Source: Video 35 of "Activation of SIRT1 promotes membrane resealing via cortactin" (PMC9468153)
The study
The authors injure the plasma membrane of cultured cells and isolated mouse muscle fibres with a laser, and test what the deacetylase SIRT1, drugs that activate it, and the actin-binding protein cortactin do in membrane repair.

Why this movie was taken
The main text does not cite this video, so its condition is unsure. From the frames it is most likely the FM 1-43 repair assay in cultured C2C12 mouse muscle cells, probably differentiated myotubes. It may belong to the supplementary test of nicotinamide mononucleotide (NMN, a SIRT1 activator; 10 mM, 12 h); whether this is the treated or the control culture is not known. Green is FM 1-43, a membrane-impermeable dye in the medium, used to follow entry through a damaged membrane. The red mark is the laser target, a 1 × 1 µm area hit with a 405 nm laser 15 times over about 20 s. In the methods, confocal images were taken every 5 s for 20 s before injury and for 4 min after. No clock or scale bar is visible in the two frames seen.

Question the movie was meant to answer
Does dye signal in the targeted cell change after the laser injury, and if so where, when and by how much?

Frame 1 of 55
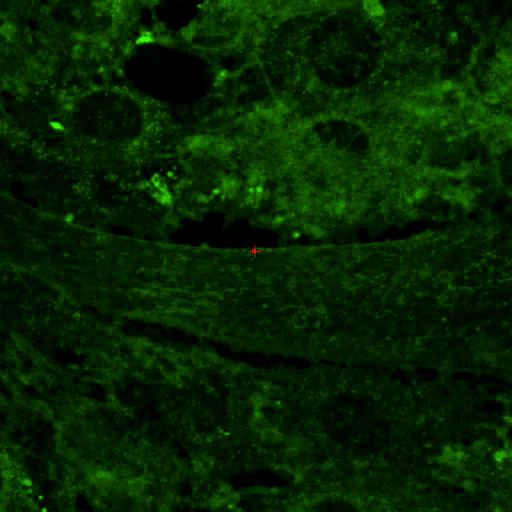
The long, smooth-edged cell crossing the field is most likely a C2C12 myotube, a multinucleate muscle cell formed by fusion, and its plasma membrane still appears to be sealed. FM 1-43 barely fluoresces in water but brightens when it inserts into lipid. It marks this cell's edge as a thin, continuous line beside a dark, apparently cell-free gap, with no hot spot at the laser target just inside that edge. Faint lengthwise streaks in the cytoplasm fit membranes or organelles aligned with the myotube's axis. This baseline signal probably comes from endocytosed dye, autofluorescence or out-of-focus surface membrane, so it need not mean leakage. The flatter neighbouring cells hold brighter puncta and patches, probably endosomes or other internal membranes, around dim ovals that look like nuclei.

The laser is about to test the barrier. A tear would let dye reach the abundant internal membranes, so fluorescence should rise from the wound until the cell reseals. In other muscle studies, calcium entering through the tear recruits annexins, dysferlin-bearing membrane and actin to close it. This study asks whether SIRT1 and cortactin support that closure, but whether this culture received NMN is unknown. The neighbours offer an uninjured comparison.

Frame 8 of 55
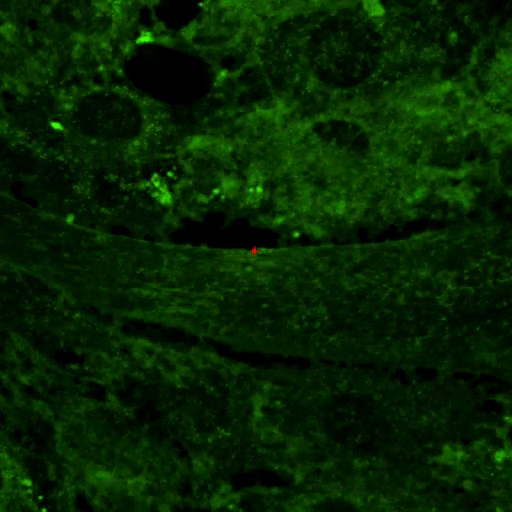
The myotube's membrane barrier has probably been breached at the laser target, and FM 1-43 is entering fast. Signal beneath the target is flat through frame 5, first rises at frame 6, and by frame 8 stands about 55% above baseline. The new signal is confined to a shallow zone under the membrane, reaching along the axis on each side about a third of the cell's width. It forms short streaks along the myotube's axis, with a small bright spot slightly deeper, so the dye is probably binding longitudinal membranes such as sarcoplasmic reticulum or mitochondria rather than filling the cytoplasm evenly. Binding to nearby membranes would also slow its spread.

The neighbours and the rest of the myotube show no matching rise, which argues against a field-wide brightness change. Laser-induced autofluorescence could contribute, but continued growth and spread would favour dye entry. The myotube's edge keeps its contour, so any tear is probably small. Calcium is probably entering too and starting repair, but neither calcium nor a repair protein is labelled, and three frames of rising signal cannot show whether resealing has begun.

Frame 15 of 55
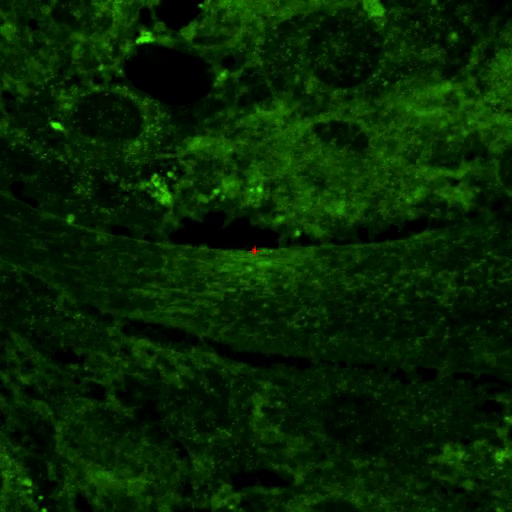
FM 1-43 keeps loading the injured myotube, so its membrane has probably not fully resealed. Signal beneath the target has climbed to about 2.3 times its baseline, though each step is now smaller than those just after injury. From this zone the dye reaches deeper into the cytoplasm and along the axis each way by about 0.6 of the cell's width. This continued growth and spread makes laser-induced autofluorescence a weaker explanation, while the neighbours, which drift by only a few per cent, argue against a field-wide change.

The brightest patches lie a little inside the cell, among lengthwise streaks, rather than as a cap on the surface. Dye is therefore probably loading internal membranes one after another as it diffuses inward. A strong rise near the wound, a cell that is still mostly unlabelled and an unbroken outline fit a small tear whose dye is caught close to where it enters. The slowing near the target could mean that repair is narrowing the tear, or that the nearest membranes are filling. Dye already inside could also brighten as it inserts into lipid, so this signal alone cannot time closure.

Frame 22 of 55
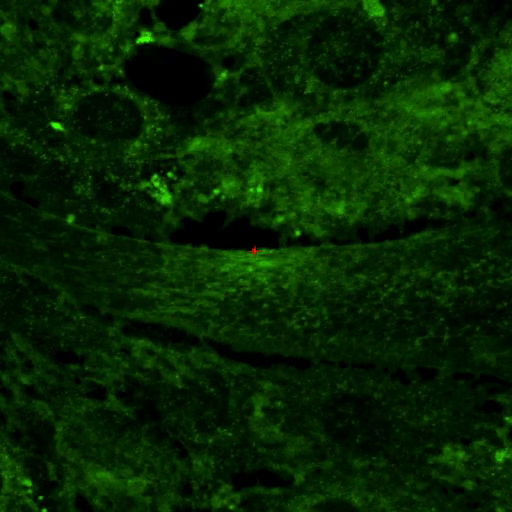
The injured myotube is still gaining FM 1-43, and the gain is moving away from the wound. Beneath the target the signal rises only about 12% more, yet the cell as a whole gains about as fast as before, because dye is filling membranes deeper and farther along the axis. The labelled zone now extends nearly one cell width each way, while the neighbours stay within a few per cent.

The brightest streaks and spot keep their places as they intensify. This fits dye adding to fixed internal membranes better than labelled vesicles travelling to the wound, and no bright plug or cap forms at the surface. The gradient, strongest near the target and fading with distance, suggests that these membranes capture dye before it can spread far.

Two explanations remain: a residual leak, or a closed wound with dye already inside still redistributing. Redistribution alone should dim the source as the outer region brightens. Here the source brightens too and the cell's total keeps climbing, which favours continued entry, although dye still inserting into lipid could do the same.

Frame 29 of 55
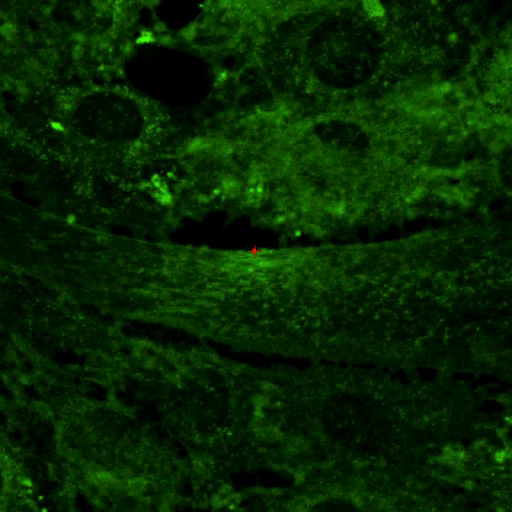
The membranes nearest the wound have almost stopped brightening, but the injured myotube has not stopped gaining FM 1-43. Over these seven frames, about 35 s if the 5 s interval applies, the zone beneath the target gains only about 4%, while the labelled zone spreads along the axis to roughly one cell width or a little more on each side. The cell as a whole is now about 20% brighter than before injury and is still climbing, more slowly than before.

A level source with a growing total is not what a fixed amount of dye would give, because spreading alone should dim the source. It fits better with membranes near the wound approaching saturation while dye still arrives and passes beyond them. That supply could be a persisting leak. It could also be dye already inside but out of this focal plane, or not yet inserted into lipid, so a closed wound is not excluded. The levelling beside the target is therefore weak evidence for resealing. In human myotubes, repair is read from a plateau of the whole cell's signal, reached after about 80 s (PMC7409186).

The cell edge by the target stays smooth, with no dye-rich cap at this focal plane.

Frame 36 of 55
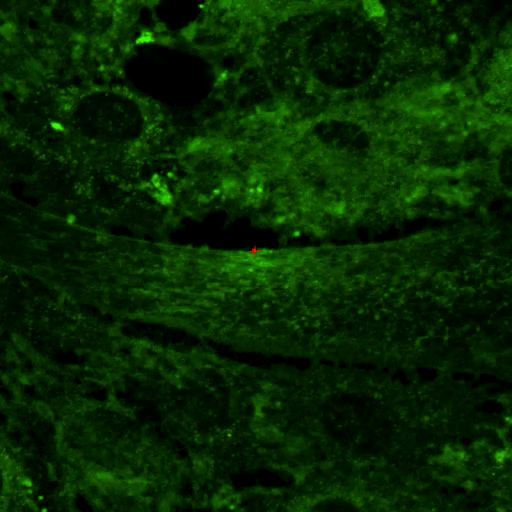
The injured myotube now splits into two regions: the membranes beneath the target are level, while those farther along the axis keep gaining FM 1-43. Beneath the target the signal changes by about 1%, yet the cytoplasm on both flanks and deeper in the cell brightens steadily, and the labelled zone reaches about 1.3 cell widths each way. The cell's total is about 24% above baseline and still rising. The neighbours barely change, so a field-wide drift does not explain it.

The gradient persists: signal is strongest just inside the wounded edge and falls toward the far side. The spread is slowing with distance, as diffusion would, and dye probably binds and releases from the lengthwise membranes as it passes along them.

A steady source feeding a spreading front favours continued supply, probably a small leak past membranes that have filled. Late arrival of dye from deeper or shallower planes of the cell could look similar. Resealing is not the simpler reading here, but the slower total gain means that the leak may be narrowing. The smooth edge shows no sign of the tear enlarging at this focal plane.

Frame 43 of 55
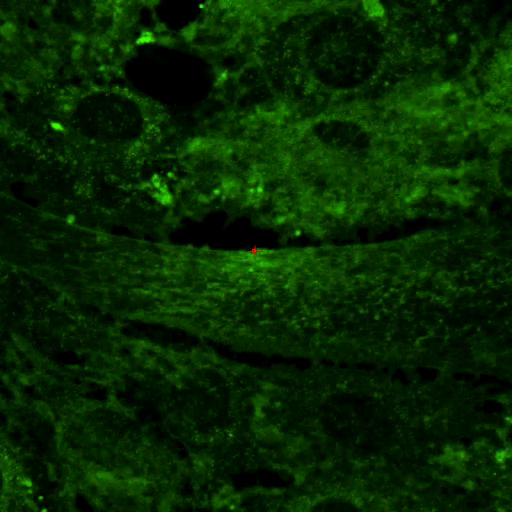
The injured myotube continues to carry or admit FM 1-43 outward, although the membranes beneath the target have not brightened for seven frames. Both flanks gain again and the labelled zone advances to about 1.4 cell widths along the axis on each side, while the neighbours stay level. The cell's total rises at nearly the same slow rate as in the previous interval, to about 26% above baseline.

The source has not dimmed while the flanks fill, so it is being replenished about as fast as it loses dye. A small leak that stays open would do this; so would exchange with labelled membranes above or below the focal plane. The level signal beside the target therefore does not strengthen the case for closure. In an earlier study, SIRT1 inhibition increased FM 1-43 entry in injured C2C12 cells (PMC6594621), but one cell of unknown treatment cannot show whether SIRT1 influenced this slow uptake.

The cell edge beside the target remains smooth, so renewed tearing is not apparent.

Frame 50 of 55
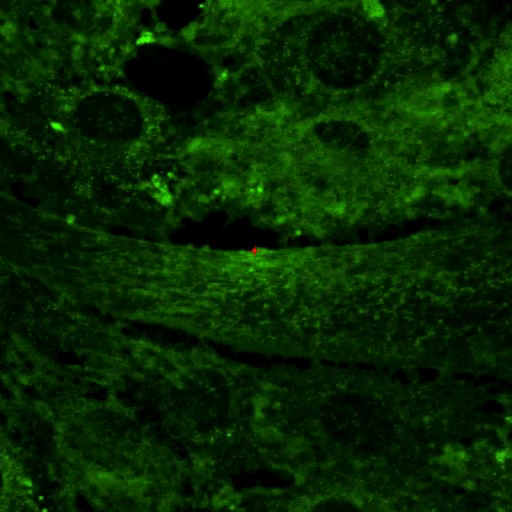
The injured myotube is still spreading FM 1-43 along its length, while the membranes beneath the target stay level. The labelled zone now reaches about 1.5 cell widths on each side, and both flanks have brightened again. The cell's total is about 30% above baseline and has not reached a clear plateau, about 220 s after signal first appeared if the frames are 5 s apart.

This advance bears on the remaining explanations. Membranes near the wound that have filled while a leak continues should let extra dye pass and push the zone outward, and that is the pattern here. Slow exchange of dye already trapped in other planes remains possible. The uptake is far from the flooding expected of a gross failure to reseal. In human myotubes a weak but continuous rise was classed as undetermined for repair (PMC7409186), and that caution applies here.

At the end of this interval, the myotube's edge just beside the target begins to push slightly into the gap. It may be the start of a bleb or of a membrane patch over the wound, but it is still very small.

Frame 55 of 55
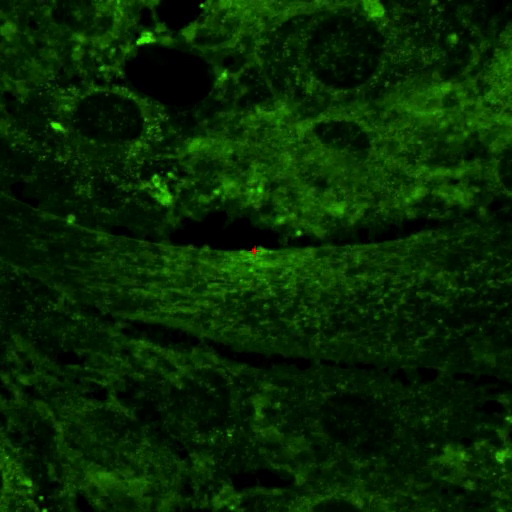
The injured myotube ends the recording with a small new bulge at its edge, right beside the laser target. The bulge grows into the gap over these last frames and carries dye-labelled membrane. It could be a bleb, a membrane patch or ordinary surface ruffling, since other small bumps lie along the same edge away from the wound. In C2C12 cells with normal SIRT1, fused vesicles formed a large convex patch at the wound, whereas SIRT1 inhibition left a concave one (PMC6594621); this bulge is too small and late to place on either side.

The zone beneath the target changes little, and the cell's total gains little beyond the neighbours' own drift. The flanks still brighten slightly, so a final plateau is possible but too short to confirm.

Taken together, dye loaded the wound zone quickly, that zone levelled off from about frame 29, and the rest of the cell went on gaining until close to the end. That course fits a small tear with a slow, lasting supply of dye. The tear may have narrowed, but closure is not shown. Calcium-driven repair, and any part played by SIRT1 or cortactin, remain unseen; judging them needs treated and control cells compared.

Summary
A muscle cell's plasma membrane keeps FM 1-43 outside. A tear lets the dye reach internal lipid, where it brightens, until the wound is closed. In other muscle studies, calcium entering through the tear drives closure through annexins, dysferlin and actin; none is labelled here.

Times assume 5 s per frame; the laser pulses may have added a gap of up to 20 s. The probable C2C12 myotube is at baseline through frame 5. Signal beneath the target first rises at frame 6, reaches about 2.3 times baseline by frame 15 (about 45 s later) and is nearly level at about 2.7 times from frame 29 (about 115 s after the first rise). The rest of the cell does not level off then. Dye keeps spreading along the axis, from about a third of a cell width on each side at frame 8 to about one at frame 29 and 1.6 at frame 55, slowing as diffusion would. The cell's mean signal rises about 20% by frame 29 and 31% by frame 55, while neighbours drift by about 5%. A small bulge appears beside the target from about frame 50. A small tear with a slow, lasting supply of dye fits this best. The tear may have narrowed, but complete resealing is not shown.

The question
Yes, dye signal in the targeted cell increases after injury, and the movie shows where, in what order and roughly by how much. Frames 1 to 5 give the baseline, frames 6 to 15 the fast local rise, frames 15 to 29 the slowing beneath the target with continued spread, and frames 29 to 50 a level wound zone with flanks that still gain. Only the last five frames hint at a whole-cell plateau. The gain is strongest just beneath the target and weaker deeper and along the axis. Whether the membrane closed is not answered: human myotubes that reseal reach a whole-cell plateau in about 80 s, and a weak continuous rise was classed as undetermined (PMC7409186). Exact timing is partial, without a clock or marked pulse, and one cell of unknown treatment says nothing about NMN or SIRT1.

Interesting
First, the myotube's lengthwise streaks on one side of the wound and speckles on the other are already faintly present before injury, and the dye makes them clearer. The internal membranes may differ in orientation or type along the myotube, or the focal plane may cut them differently. Confidence is moderate for the pattern and low for the cause; z-stacks with sarcoplasmic reticulum and mitochondrial markers would test it.

Second, a small bulge grows at the edge beside the target in frames 50 to 55. Confidence is high that it appears and low for its cause: a bleb, a late membrane patch or surface ruffling, since other bumps lie on the same edge and one is present at frame 1. In C2C12 cells a convex patch forms at the wound and SIRT1 inhibition prevents it (PMC6594621). Longer recording with labelled annexin, and uninjured edges as controls, would help.

Third, the wound zone stays level while its surroundings fill. Membranes there may be saturated by a leak that stays open, or replenished from other focal planes. Confidence is moderate for a lasting supply and low for its source; adding the dye only after a delay, or washing it out mid-recording, would separate these.

